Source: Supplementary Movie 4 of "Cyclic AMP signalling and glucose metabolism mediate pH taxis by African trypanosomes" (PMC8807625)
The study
The authors grow procyclic (insect midgut) forms of Trypanosoma brucei as communities on semi-solid agarose plates and test how external acid or alkali affects their collective movement. They compare early and late procyclic forms, two successive stages in the tsetse midgut.

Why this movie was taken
It is the late procyclic, sodium hydroxide case of the plate assay; companion movies show early forms with acid or alkali. The late forms were probably strain EATRO1125 (not stated for the movie). One plate is filmed, with a single community in the centre. Black arrows labelled OH mark where NaOH was spotted, on both sides (in the general protocol, 30 µl of 1 M, about 1.5 cm away, then 16–20 h at 27 °C). No fluorescent marker is described. The blue-purple colour and the red marks are not explained; the colour may come from a pH indicator in the medium. Frame interval and scale are not given; dishes are 85 mm across. The video is a rewind loop, so part of it may play backwards.

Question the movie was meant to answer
Does a community of late procyclic forms respond to a nearby source of alkali, and if so, how and where?

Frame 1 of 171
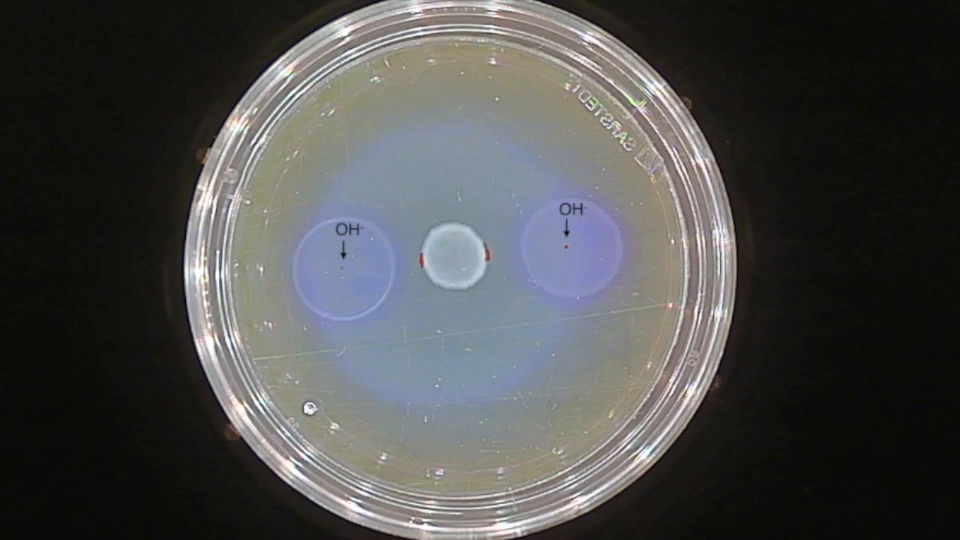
This system is a community of late procyclic *Trypanosoma brucei*, the tsetse midgut stage, growing on semi-solid agarose. Each parasite swims by beating a flagellum attached along its body. Crowded on a moist surface, the cells also behave as a collective. In other work, early procyclic communities send out radial projections, whereas late ones do not (PMC4214818). Procyclic cells turn glucose mainly into excreted acetate and succinate (PMC7951978), so a dense community can probably create its own pH gradient. The NaOH spots on either side impose an external gradient, testing whether late forms still sense pH and whether any movement is directed toward or away from alkali.

At this point the parasites form one compact, nearly circular community, about a centimetre across judging by the dish, with no projections toward either source. The paler rim suggests cells are packed or piled more thickly at the edge, though individual cells are not resolved. Alkali is already present: the medium is most strongly tinted in and around both spots, consistent with a pH indicator. The wider tinted zone around the plate's centre is not evidence of acid from the parasites, because a companion plate given acid shows the same zone in nearly the same place; lighting or the plate itself is likelier. Red marks flank the edges facing the spots, and in the companion movies such marks sit at or near the leading edge of the parasites at the start, so they probably record the starting boundary. Because the video loops in reverse, frame order alone cannot establish the direction of time.

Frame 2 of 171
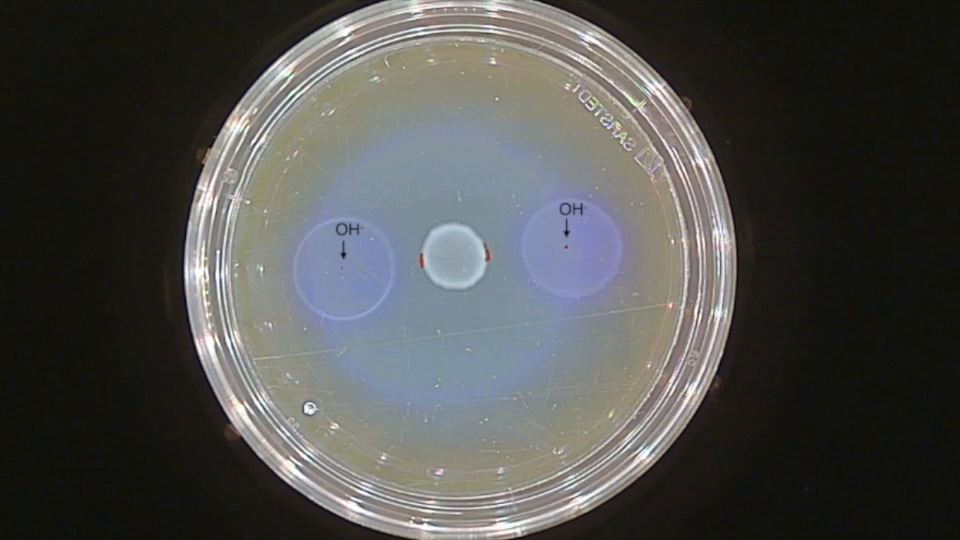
The late procyclic community holds its position over this single step. Its outline is still nearly circular, and both edges facing the alkali still meet the red marks, with no projection, retreat or thinning on either side. The stimulus has already begun to change: the deeper tint just outside the left drop's rim, on the side facing the parasites, and the tint at the far edge of the right drop both weaken slightly, as expected if hydroxide is starting to soak in and become diluted or buffered.

This stillness does not show that late forms ignore alkali. Individual parasites may be swimming within the mass, but the boundary would move visibly only if many cells shifted together or the population grew outward. The interval is unknown and may be too short for either, or the hydroxide reaching the edge may still be too weak to bias movement. For now, the frame gives only a symmetrical baseline for comparing the edges facing the sources with those facing away.

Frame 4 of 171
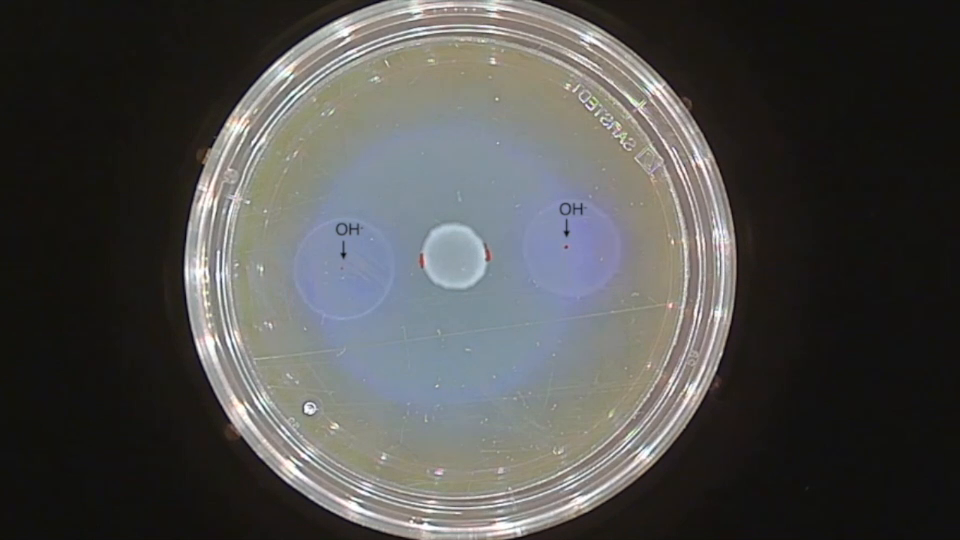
The late procyclic community still shows no collective response. Its edge stays nearly circular and level with both red marks, with no bulge toward the alkali and no retreat from it.

What changes is the stimulus: the outlines of both NaOH drops fade steadily, most clearly the one with the sharper rim, and their tint weakens. Liquid is probably soaking into the agarose, or evaporating, so the raised edge flattens. This would suggest the movie is running forward here. As the drop is absorbed, hydroxide should diffuse through the gel toward the parasites, losing strength to the buffer and to any acid they release. The community may therefore not yet have met much alkali, so its stillness is not evidence of indifference.

Only the tint added at the spots tracks the alkali. The broad tinted zone encircling the community is also present on a companion plate that received acid, so it cannot be read as pH at the community's edge.

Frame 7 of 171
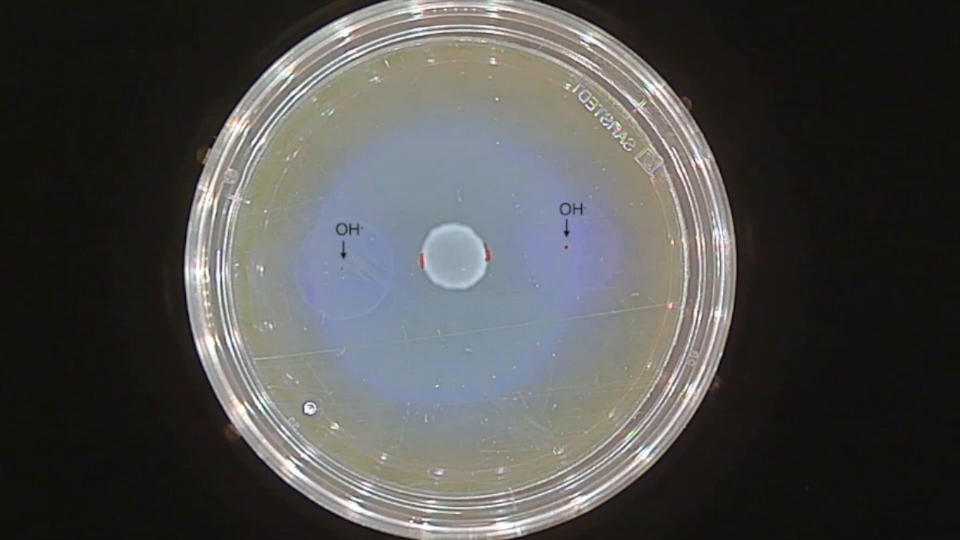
The late procyclic community still holds its place while the alkali passes from a surface drop into its surroundings. The drop outline on the right-hand source has almost vanished and the other is only a faint ring, yet much of the added tint at both sites remains, weaker than before. This fits NaOH soaking into the agarose rather than being lost, and further supports forward playback.

The parasites' edge remains nearly circular and in contact with both red marks, with no difference between the sides facing the sources and those facing away. Any biased swimming by individual cells has therefore not added up to movement of the mass.

The right spot looks deeper in its outer half, where the drop crosses the edge of the fixed tinted zone. That half is also the one losing tint fastest, and the left spot is not paler toward the parasites, so the pattern gives no sign that their acid is neutralising the nearer side. A faint added tint begins to show just beyond the former rims, but nothing here shows when hydroxide reaches the cells.

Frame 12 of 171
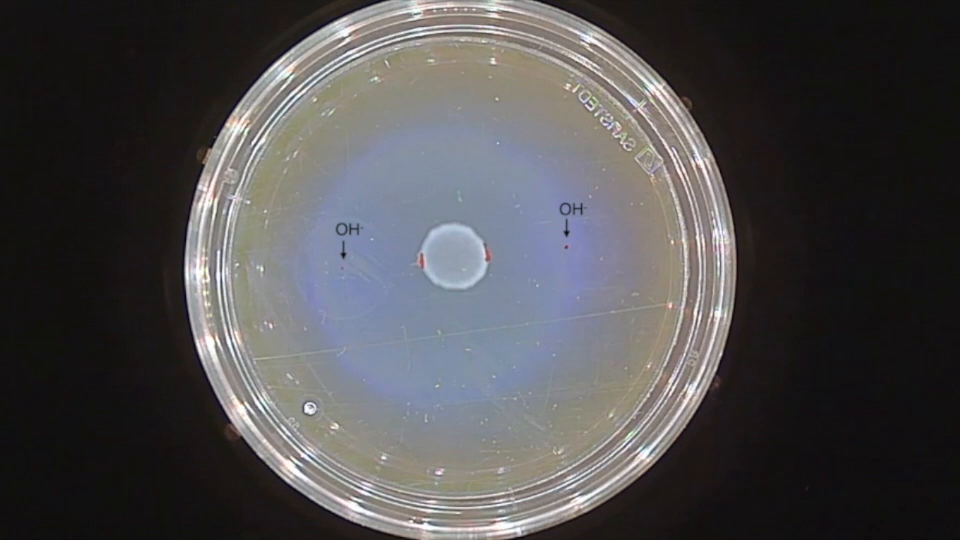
The late procyclic community begins to send a few parasites out toward the left source: a tiny pale spur crosses the rim beside the red mark and lengthens over successive frames to about 1 mm. It is thin and near the limit of what the movie resolves, but its steady growth makes a flicker unlikely. The rest of the edge, including the side facing the right source, stays round.

Meanwhile the alkali signal spreads and weakens. The right-hand source loses its compact, bounded patch, and the last outline of the left-hand drop has almost dissolved. The added tint falls most in the outer half of the right spot, so both of its halves are now similarly tinted above background, and a faint tint extends a few millimetres past the former rims in all directions. Hydroxide is probably diffusing through the agarose and being diluted and buffered, with no sign of extra loss on the side facing the parasites. The faint tint reaches almost to the left rim at about the time the spur appears, which would fit a response to diffusing alkali, but it is barely above lighting drift.

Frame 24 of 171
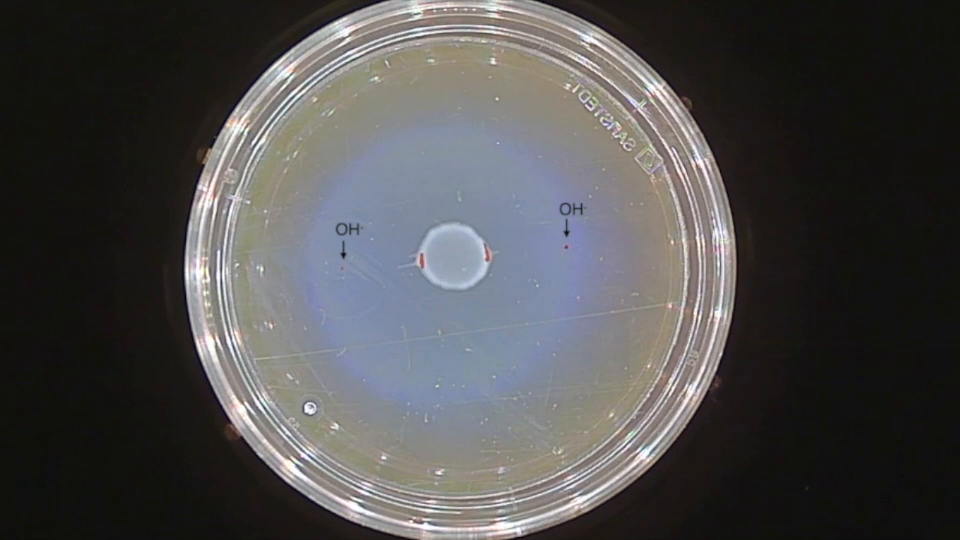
The late procyclic community now clearly responds to the alkali: the spur at the left edge lengthens steadily into a thin projection, reaching about 3.5 mm toward that source. A second, shorter left tip leaves beside it and is about 2 mm long by the end, and a tip of little more than 1 mm emerges last on the opposite edge, facing the other source. The remaining boundary stays round, so general outward growth cannot explain this. Probably small groups of parasites at each facing edge sense the pH gradient and swim outward together, perhaps with cell division adding to their numbers.

Movement proceeds as the added tint around the drops is still fading and spreading, which would fit a delayed response to hydroxide diluted by diffusion. The sources are roughly equally distant, so the left side's head start may reflect local gradient or surface differences. Two exits opening separately on the left make a single chance flaw in the agarose a less likely guide, though surface guidance remains possible.

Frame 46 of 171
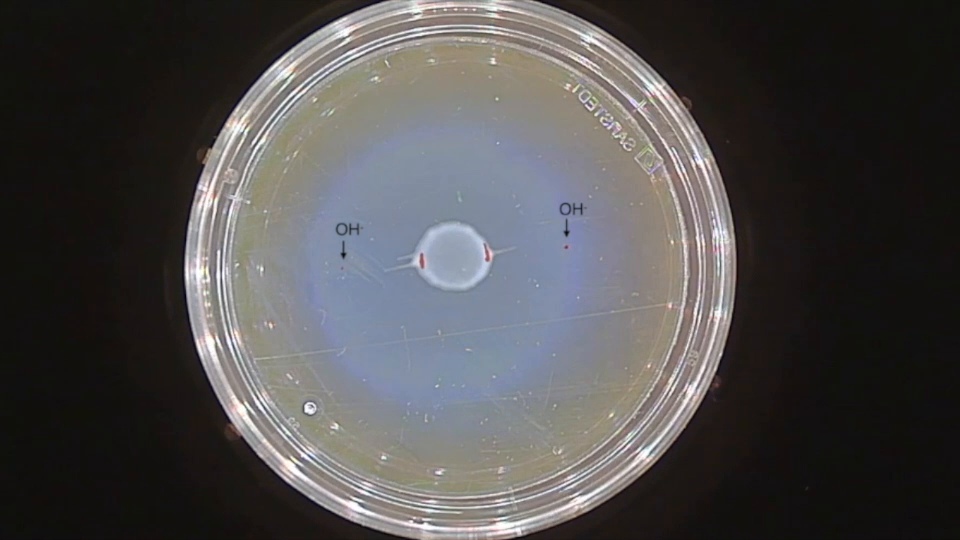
The late procyclic community now sends parasites toward both sources along three projections. The main left one reaches about 5.5 mm, its tip passing the former rim of the left drop, and the branch beside it grows, almost parallel, from about 2 to 3.5 mm. The right tip has become a straight projection of about 3.5 mm. It extends at least as fast as the left over this interval, so the left side's head start reflects earlier departure more than faster migration.

The rest of the rim stays smooth and round. This strengthens the case for directed movement: small groups of cells probably sense the pH gradient and swim outward together along a wet film on the agarose. The bases thicken slightly, as if more parasites are joining from the rim, but division could also add cells and neither is resolved.

The last added tint around the drops fades almost to background, so the projections keep advancing while the visible alkali signal disappears. Their narrow, straight paths still leave guidance by surface grooves possible, and without an untreated plate attraction to alkali is not proven.

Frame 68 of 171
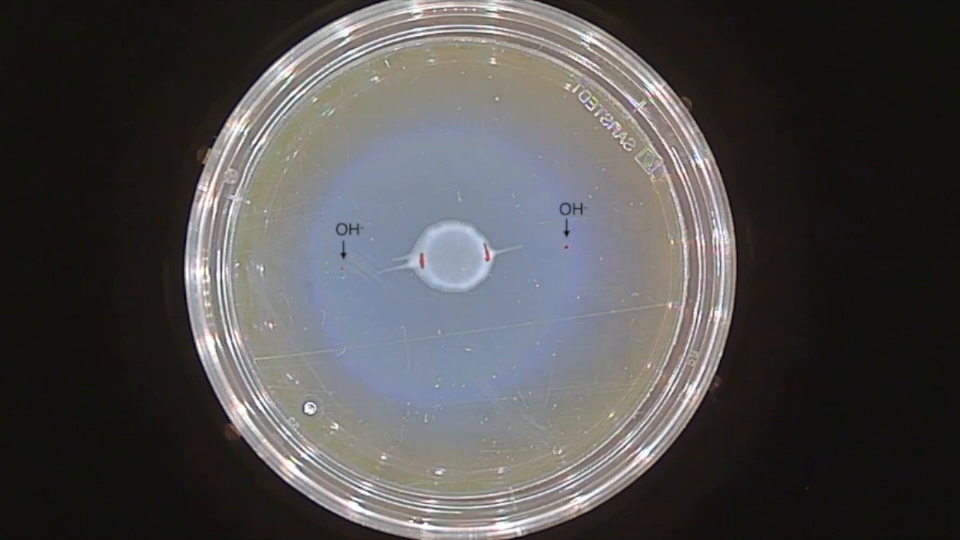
The late procyclic parasites keep moving out toward both alkali sources, but more slowly. Each main projection gains only about 1 mm, similar on the two sides, compared with roughly 2 mm over the previous, similarly long interval. The shorter left branch also lengthens a little, staying separate from its neighbour.

Behind the tips, the bases broaden into tapered shoulders, most clearly on the left, so cells are accumulating at the exits. This probably reflects continued recruitment from the rim plus some division. The slowing could mean that the pH gradient is flattening as hydroxide spreads, or that too few cells or too little surface fluid reach the tips; the nearly unchanged tint cannot distinguish these.

The rest of the rim expands only marginally and becomes slightly uneven, with no distinct projection away from the sources. Growth or slow spreading could explain that, whereas the long outgrowths remain restricted to the facing edges.

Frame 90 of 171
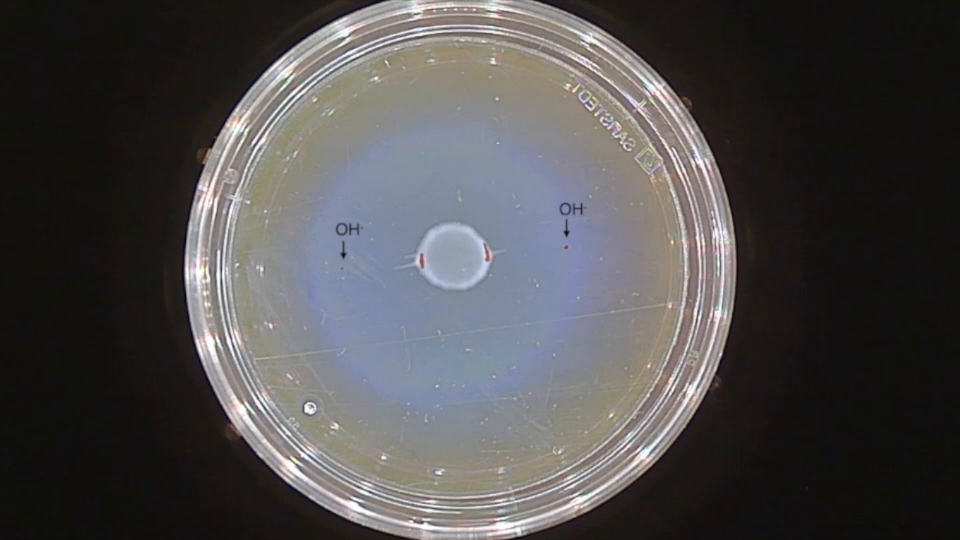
The late procyclic parasites reach their maximum outgrowth within this interval: both main tips creep outward slightly, then all the projections appear to shorten, slowly at first and then faster. By the end the left one is back to roughly 4 mm and the right to about 2 mm, with thinner shoulders and a smaller, smoother rim. This is almost certainly the movie rewinding rather than parasites fleeing alkali. Real retreat would have to draw both sides and the rim back together along the outgrowth paths, leaving no visible trail of cells. Reappearance of the NaOH drops would settle it.

The real endpoint is therefore long outgrowth restricted to the edges facing the sources. The longest left tip ends about 2.5 mm inside the left drop's former outline, so the alkali left there must be tolerable, and the right tip ends at about the near margin of its drop. The apparent withdrawal retraces the outgrowth at a nearly constant 3.5 to 4 times its pace, slow where the tips had advanced slowly and fast where they had advanced fast. The slowing of the tips is thus part of the original recording. Whether the gradient, surface fluid or simply the end of filming limited them remains unknown.

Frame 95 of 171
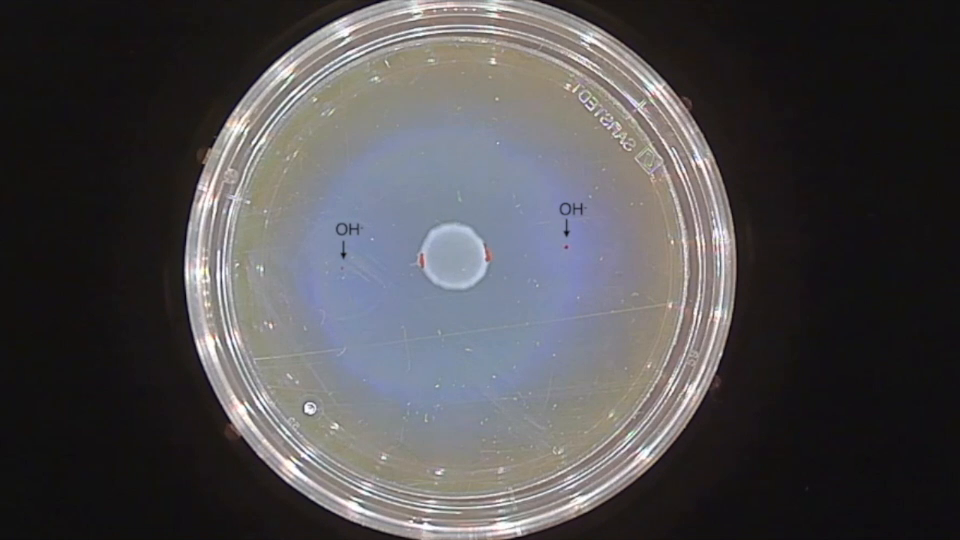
The late procyclic community is almost certainly being shown in reverse: its projections draw back into the rim at a near-steady pace, until the right one is gone and only a spur of about 1 mm remains on the left. The alkali now supports this independently. The tint around the right-hand source gathers back toward the spot, whereas diffusing hydroxide would not spontaneously re-concentrate. The drops have not yet reappeared, so that final check is still pending.

Read in its true direction, this is the departure sequence again: parasites leave the left edge first, and the right-facing group follows while the tint near its source is still spreading. No trail of cells is left on the vacated agarose, which argues against real retreat. The replay covers the outgrowth in far fewer frames than before, so this speed says nothing about swimming. Being the same recording, it adds no second test of attraction to alkali.

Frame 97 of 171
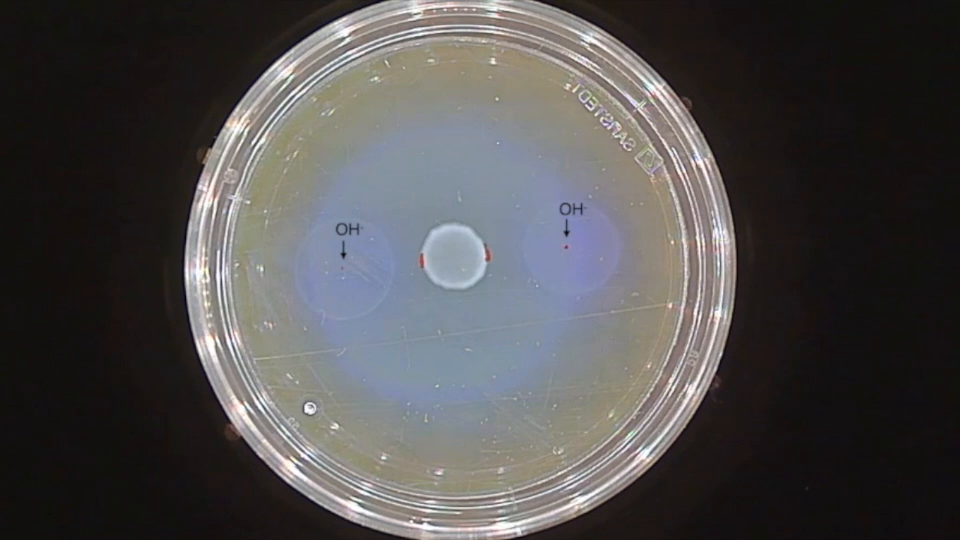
The reappearing alkali drops settle the playback question: hydroxide solution absorbed by agarose cannot gather back into two sharp-edged drops, so the movie is running in reverse. The last left spur is drawn in together with them, leaving the late procyclic community smooth and round.

In true order, parasites wait while the drops soak in, and the first group emerges on the left once the left drop's outline is faint and the right patch has lost its clear boundary. This fits a response to hydroxide diffusing through the gel.

The restored outlines also suggest why the left leads. Although the spot centres are about equally distant, the left drop's near edge lies roughly 4.5 mm from the community and the right's nearly 6 mm, so alkali may have reached the left rim sooner.

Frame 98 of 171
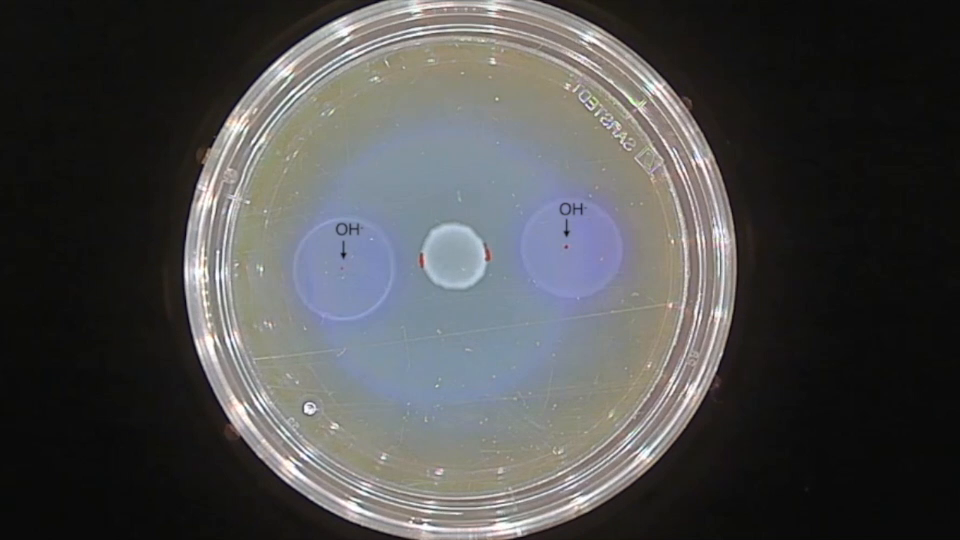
The late procyclic community is back at its starting state. In the rewind both alkali drops regain crisp rims, and liquid again covers the surface streaks that showed inside the left spot as it soaked in. Read forward, this is the waiting phase: hydroxide is entering the agarose while the parasites' edge stays round and level with both red marks, with no projection on either side.

A deeper tint already extends past the left drop's rim toward the community, and it weakens as that drop sinks in. Hydroxide has therefore probably begun spreading sideways before any mass movement, then is diluted and neutralised. The delay before outgrowth could include diffusion time as well as the time cells need to sense the gradient and gather at the edge. With the rims sharp, the right drop is still more than a millimetre farther from the community than the left, so distance remains a possible reason for the left side's head start.

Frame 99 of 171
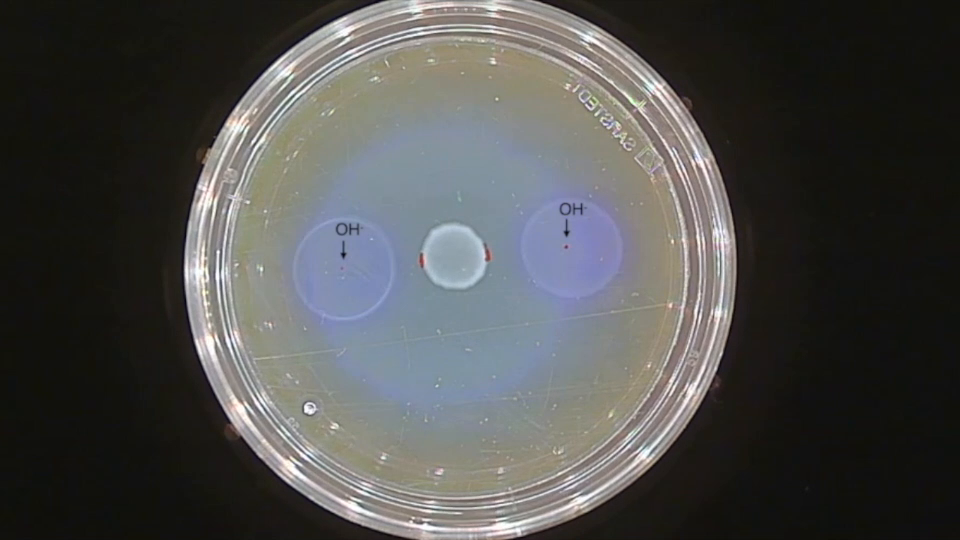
The late procyclic community does not visibly change: its edge stays smooth, round and level with both red marks, and no parasites leave toward either source.

The only hint of change is in the alkali. Faint surface streaks show again inside the left drop, whose rim looks slightly softer, and the deeper tint just outside it is a little weaker. This is the order expected as liquid sinks into the agarose and hydroxide is diluted and neutralised, so the rewind has probably turned and the movie may be running forward again from the start. One step this small could be flicker, and only continued fading of both drops would confirm it.

If so, the parasites are back in the waiting phase before outgrowth. Any projections that follow would be the same recording replayed, not a second response to alkali.

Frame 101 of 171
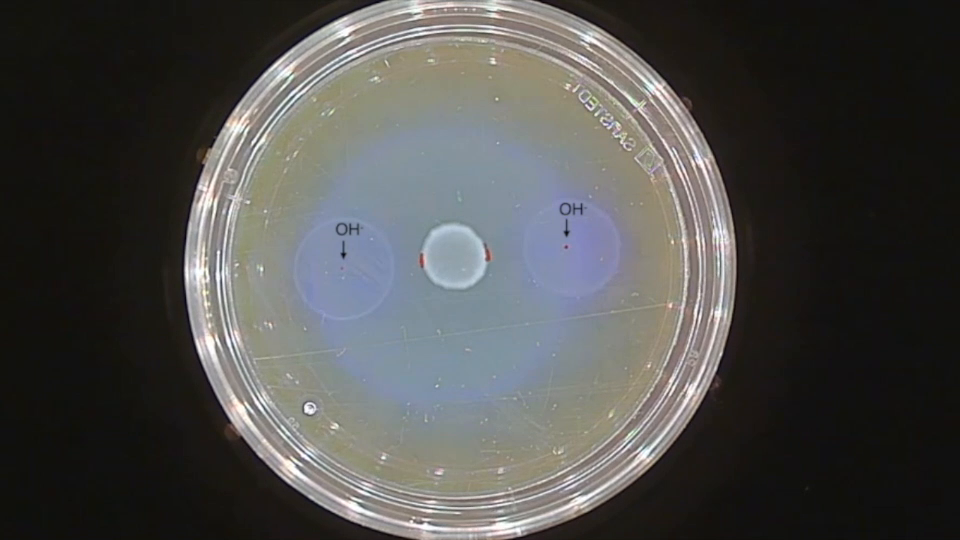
The alkali is soaking into the agarose again, while the late procyclic community stays put. Both drop outlines weaken steadily and the streaks inside the left spot become clearer, which confirms the tentative turn in the last note: the movie has restarted forward. The parasites' edge remains round and level with both red marks, with no projection on either side.

The tint fades around the left drop and across the right spot. The right spot's outer half still looks deeper, but it is losing tint at least as fast as the half facing the community, and fastest at its far edge. Dilution into the gel and its buffer is therefore enough to explain the fading, and nothing here shows that acid from the parasites neutralises the nearer side. Any effect of their acid on the gradient they later respond to remains possible but unseen, and this replay adds no independent test.

